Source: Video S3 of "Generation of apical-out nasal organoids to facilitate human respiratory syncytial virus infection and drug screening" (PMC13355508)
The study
The authors grow primary human nasal epithelial cells, from biopsies of healthy non-smoking donors, as organoids without extracellular matrix, and test how culture temperature (32.5°C or 37°C) affects them. For comparison they also grow the cells as flat air-liquid interface (ALI) cultures on porous membrane inserts, with medium below and air above.

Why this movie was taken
It belongs to a set of ALI movies comparing temperatures and differentiation times. If the number is right, this is donor 1 (a 37-year-old woman), kept at 37°C for 21 days; the companion ALI movies show donor 1 at 32.5°C for 21 or 42 days. The image is a single greyscale transmitted-light panel, with no fluorescent marker visible. Scale bar 100 µm. The frame interval and real duration are not stated, and no clock is printed.

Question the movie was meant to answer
Is there ciliary beating in this culture or not, and if there is, where in the field?

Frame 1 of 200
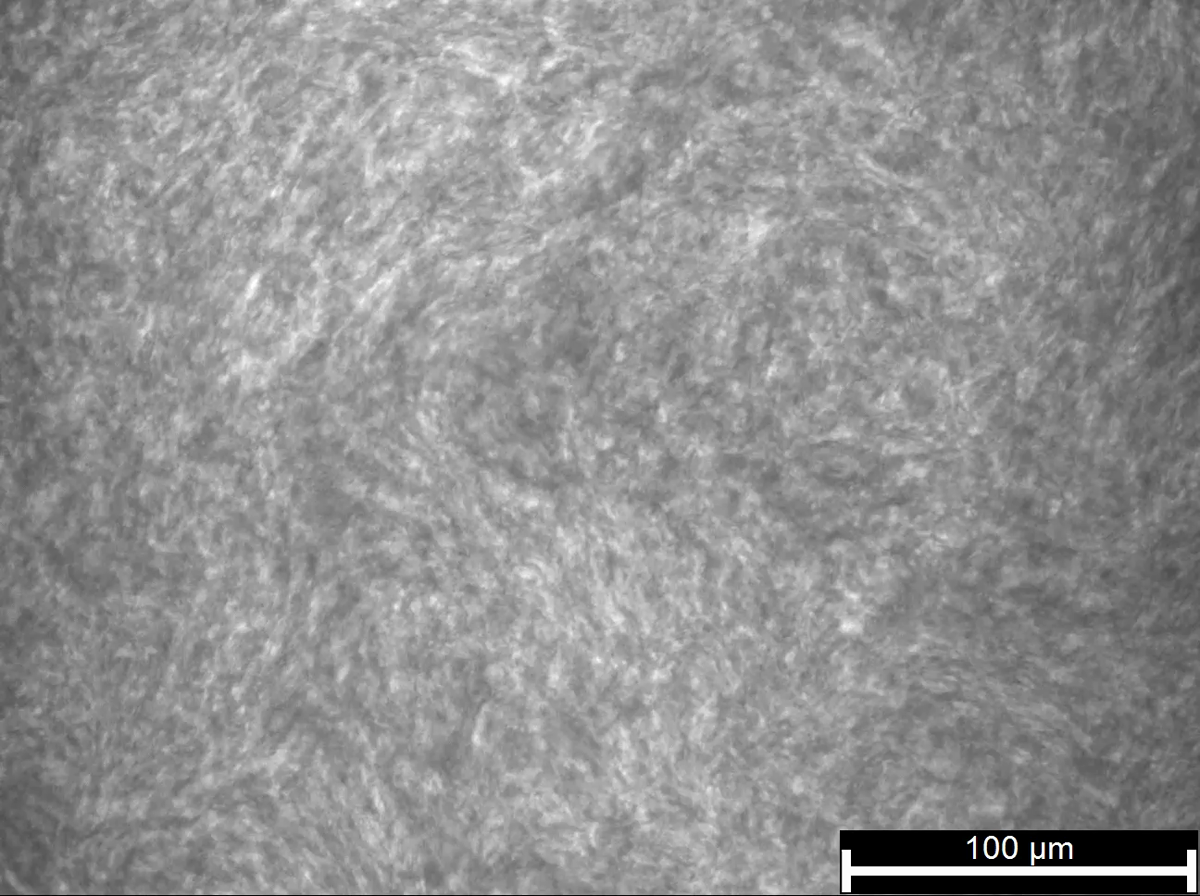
This is a human nasal epithelium rebuilt on a porous insert: basal cells anchor it and act as progenitors, secretory cells release mucins, and multiciliated cells carry motile cilia at the air-facing surface. In human airway generally, each multiciliated cell bears some 200 cilia about 6–7 µm long, whose dynein motors slide microtubule doublets to drive a whip-like stroke, typically around 10 times per second, sweeping mucus and trapped particles along. Medium below feeds the cells, while exposure to air above promotes differentiation. The movie asks whether this culture, probably donor 1 after 21 days at 37°C, has reached that working stage, and where.

The epithelium appears as a continuous sheet, with no gap across roughly 350 µm. Contrast comes only from how the unstained layer bends and scatters light, and cell borders cannot be made out. Fine streaks, a few micrometres wide, run roughly parallel within patches but turn between them, as in the diagonal grain of the close-up. They could be ciliary tufts leaning together, with only local agreement in direction, but mucus strands or out-of-focus cell relief would look similar. One still cannot show beating; fast, repeated flicker fixed in place over particular cells would be the evidence, whereas drifting texture would suggest moving mucus.

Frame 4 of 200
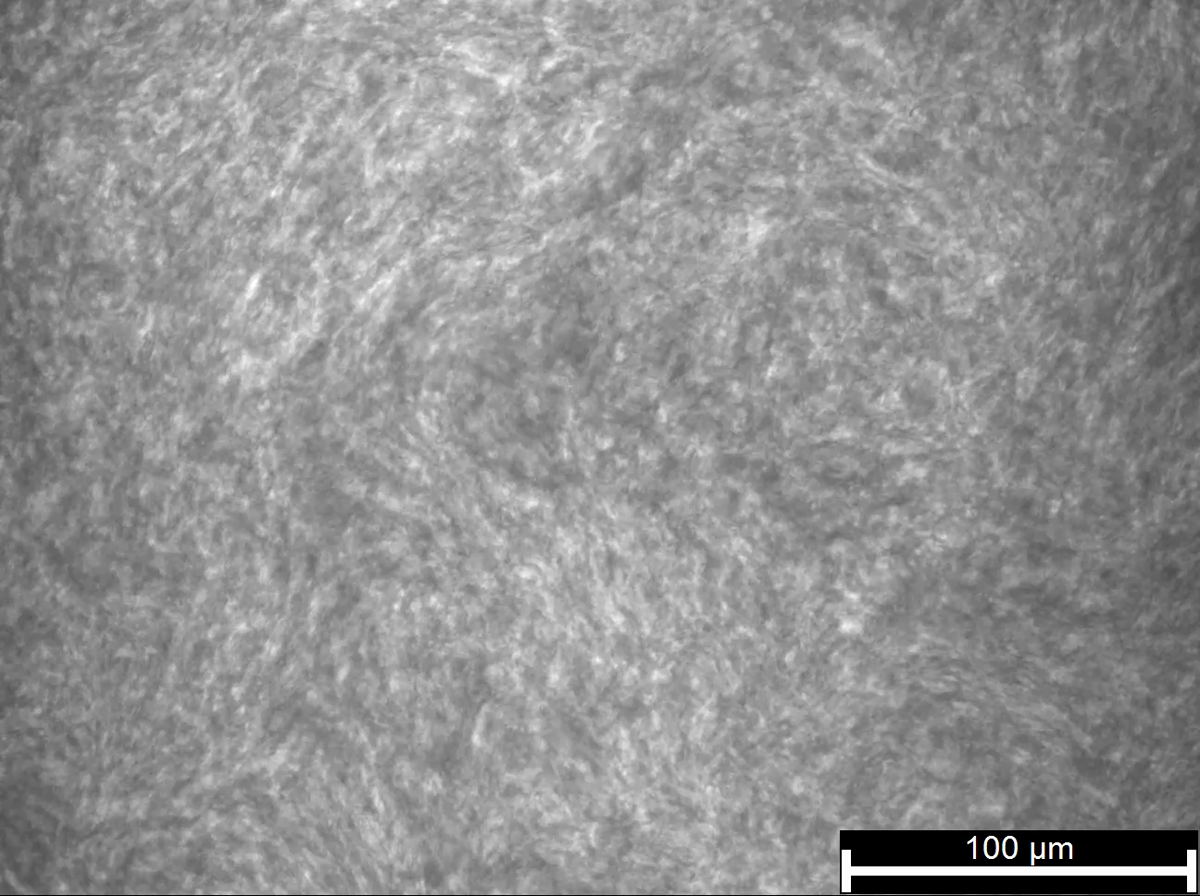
Some of the epithelium's cells are probably already moving their cilia, because the first change in the culture is concentrated in particular patches. The largest, some 60 µm long, lies about 60 µm from the bright streak; a smaller one borders the small ring-like feature in the close-up. Local brightness changes there about three and a half times as much as over the quiet tissue between. The change is only a faint lightening and darkening, so no single stroke can be followed by eye, but ciliary tufts passing through different tilts would scatter light in this way.

The short curved ridge and the coarse streaks keep their place and shape, so they are probably cell relief or settled mucus. One such step cannot show rhythm, and passing mucus could also alter the light; repeated change in the same patches would favour beating.

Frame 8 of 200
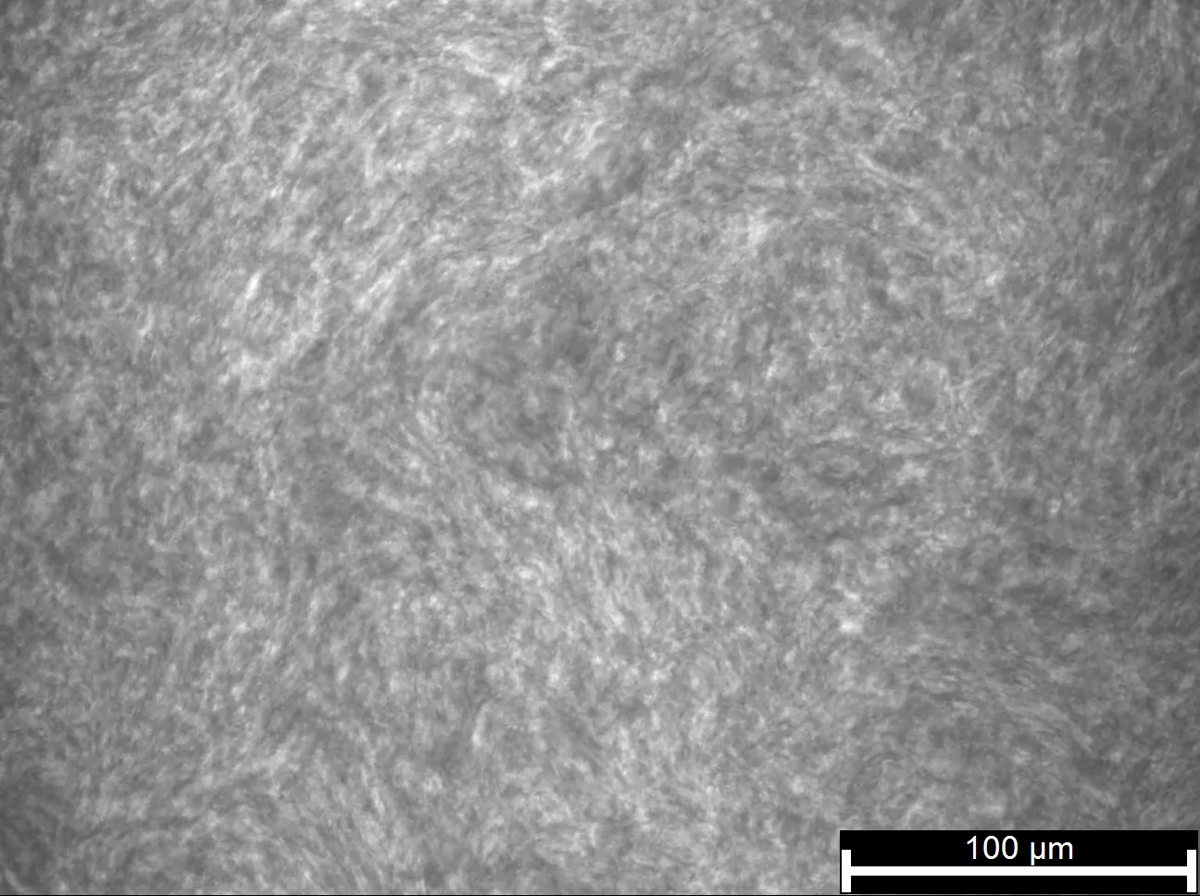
The same patches of epithelium change again, while the quiet tissue between them stays steady, which makes ciliary beating more likely than chance flicker. The largest patch, the one beside the small ring-like feature and a third, some 50–60 µm from the largest, each vary nearly three times as much as quiet tissue. Their light rises and falls in place and nothing travels across the cells, as expected of cilia anchored to their own apical membranes and unlike a sheet of mucus sliding past.

The curved ridge and the streaks around it again hold still, which also argues against the whole culture shaking. Too few images have passed to establish a rhythm. Neighbouring airway cells usually beat at slightly different rates and phases, so the patches need not brighten together.

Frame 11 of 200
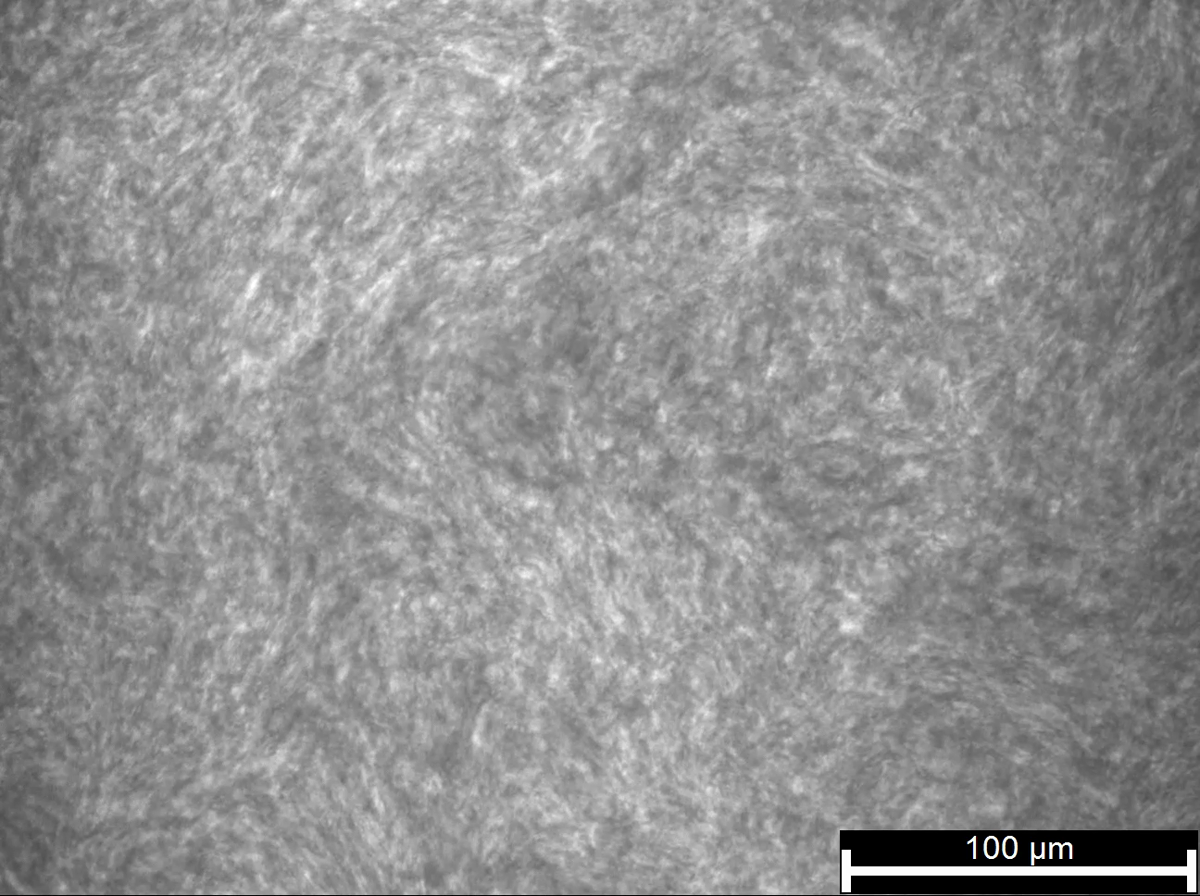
The epithelium keeps flickering in its active patches, at about two to nearly three times the change in quiet tissue, and the patches stay where they were. The bright streak and the partial ring beside it lie outside them: both keep their position and outline and vary hardly more than the background. The cells under the ring are therefore not visibly beating here, and their stillness is a useful comparison within the same culture.

The partial ring is roughly 25 µm across, wider than the apical face of a typical airway epithelial cell, usually under about 10 µm. It is therefore probably relief over a small group of cells, such as a slight bulge, or mucus settled around one, and not a single ciliary tuft. No mucus is seen moving. A fixed grain and moving cilia can coexist, because much of the steady pattern probably comes from cell bodies and the insert.

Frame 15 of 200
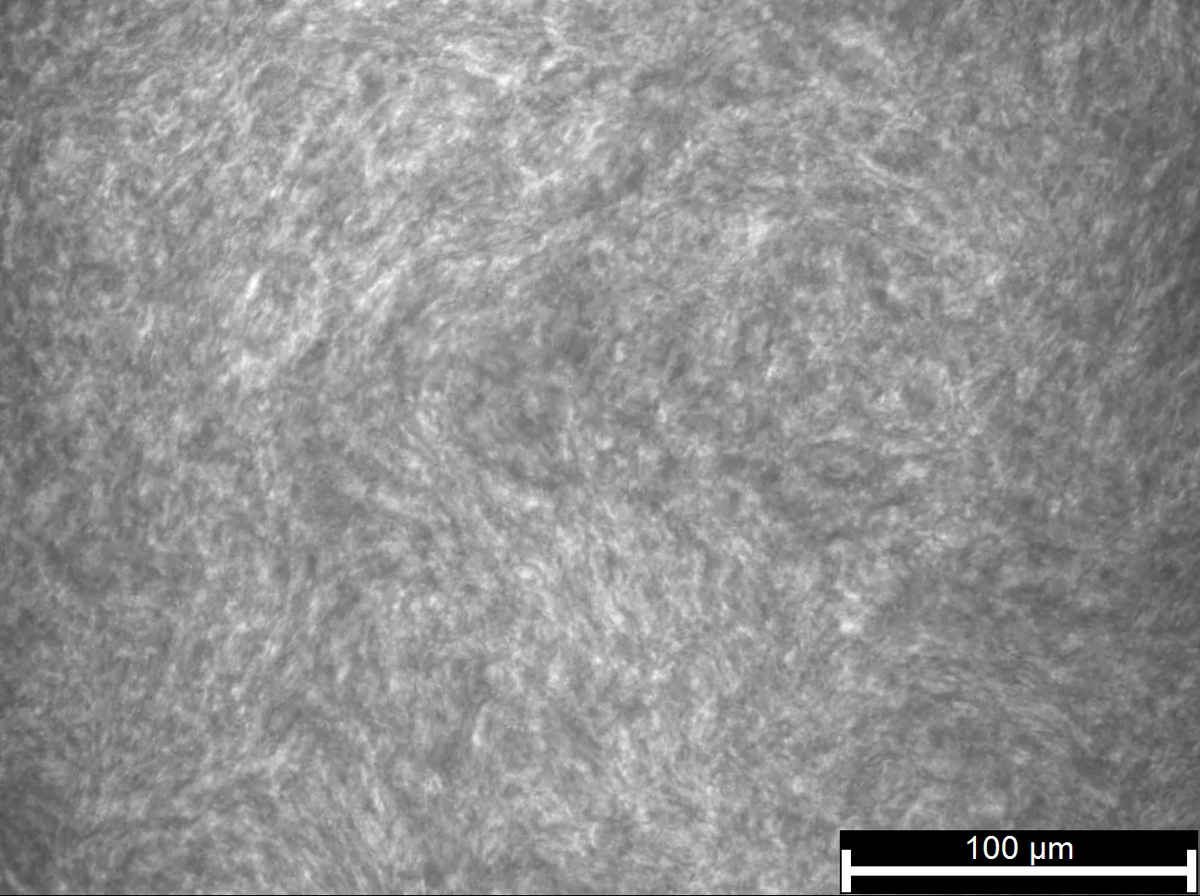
The epithelium's active patches change once more while their surroundings stay quieter, so the sites of probable ciliary activity have now held through several successive images. The patch beside the small ring-like feature, in the close-up, varies almost three times as much as quiet tissue. The curved ridge stays at background level. The cluster of small bright granules lies between these extremes: its surroundings flicker weakly, and the granules themselves keep their position.

The granules therefore say little against beating. Loose particles in fluid over active cilia would be expected to drift, so these are probably held in the cell layer or in stiff mucus, with weaker ciliary activity nearby or scattered light reaching them from the active patch. There is still no visible transport. A regular rhythm is the remaining test.

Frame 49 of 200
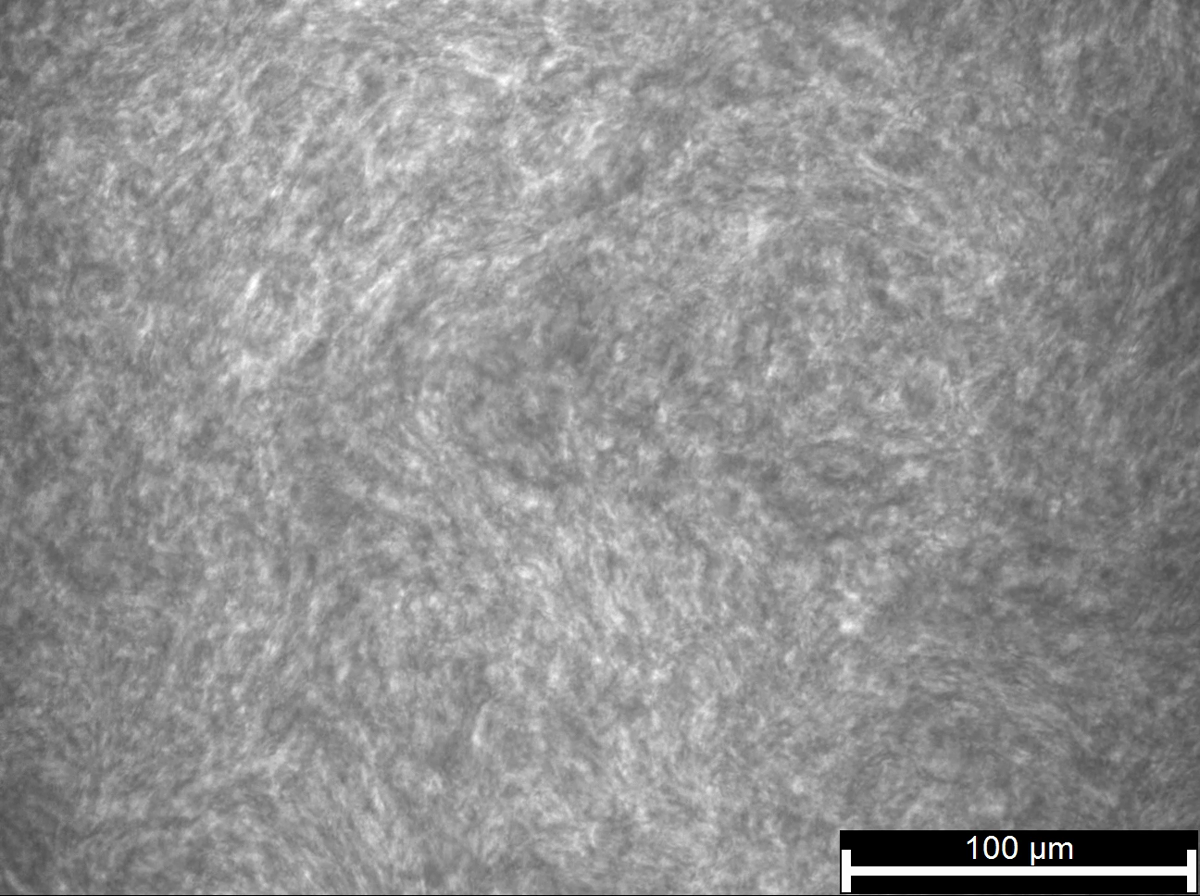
The epithelium's active patches now show a clear rhythm, which identifies them as probable sites of ciliary beating. Each image is shown twice, so these 34 frames hold about 17 distinct images, enough for two to three cycles. Light in the largest patch rises and falls about every 6 images; in the patch beside the small ring-like feature, about every 5; and in a small site on the other side of the granules, about every 7. The quiet tissue has no such repeat. Different steady rates side by side fit groups of cells driving their own cilia and rule out lamp flicker or a shaking stage.

The bright streak, partial ring and grain stay in place, and no surface material is carried. If the cilia beat near the typical 10 per second and no cycles are skipped between images, the camera took some 50–70 images per second. Skipped cycles cannot be excluded, so the true rate remains unknown.

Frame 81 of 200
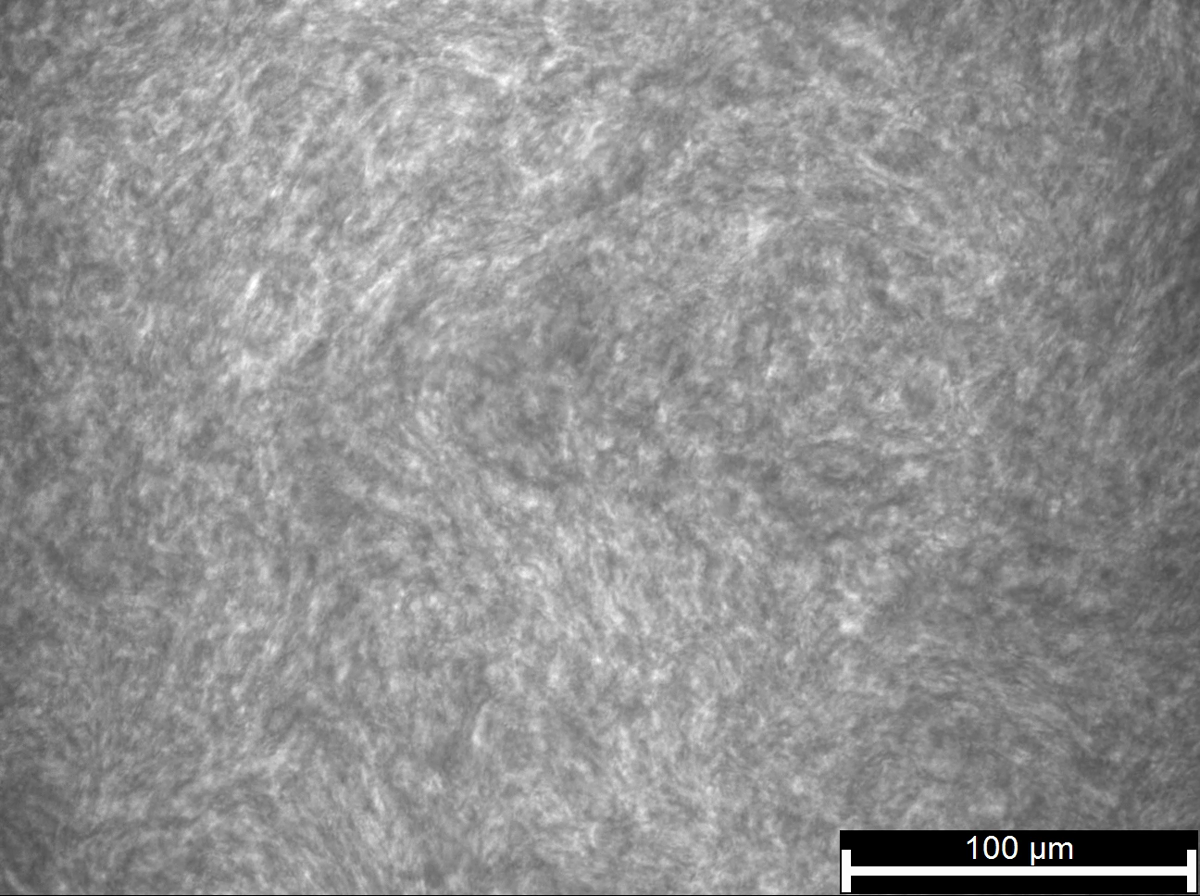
The multiciliated cells probably keep beating at the same sites, each near the pace it had before. The largest patch still cycles about every 6 images, the one beside the small ring-like feature about every 5, and the site on the other side of the granules about every 7. Another small patch, roughly 17 µm across and some 60 µm from the centre of the largest, repeats so evenly that its whole area shares one period of about 6 images. That is wide enough for a few cells, so neighbours there probably beat at a matched rate.

Irregular mucus movement would be unlikely to hold such steady, separate rates. The ridge remains still, so inactive tissue lies between active groups. Nothing visible is carried: the strokes may be too poorly aligned to drive flow, or there may be little loose material to move. The absence of cell rearrangement says little about maturity, since the record probably lasts only seconds.

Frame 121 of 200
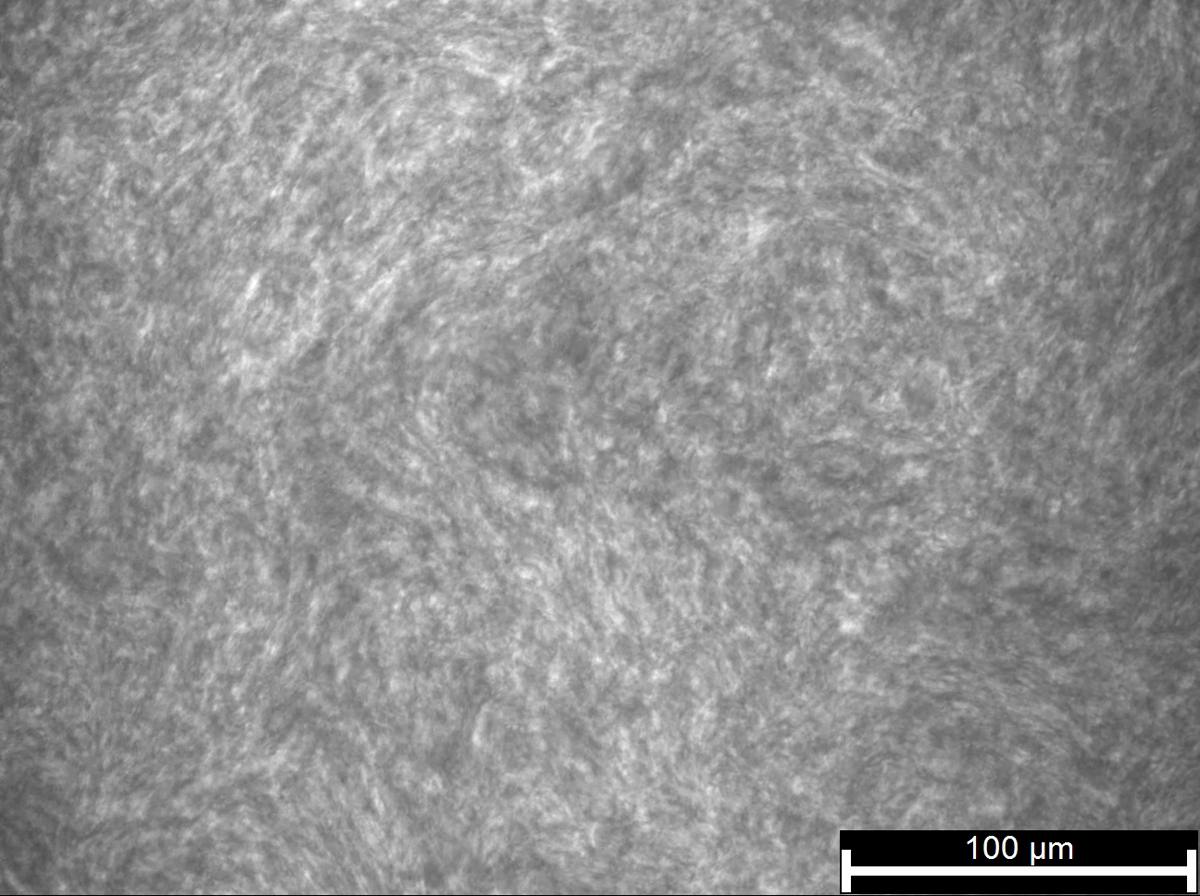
The epithelium's patches go on cycling over these 40 frames, about every 6 to 7 distinct images, so ciliary activity is sustained and not a brief burst. At one edge of the largest patch the flicker weakens for a time, although the patch as a whole keeps its strength. Neighbouring cells beating at slightly different rates could do this, because their light changes reinforce and then cancel; a cell briefly reducing its stroke would look similar.

If this is the day-21 culture at 37°C, differentiation has gone far enough to yield groups of motile cilia, while the curved ridge and other quiet areas show no strong beating. Those quiet areas could hold secretory or immature cells, immotile cilia, or cilia out of focus; the image cannot separate them. No mucus transport is visible.

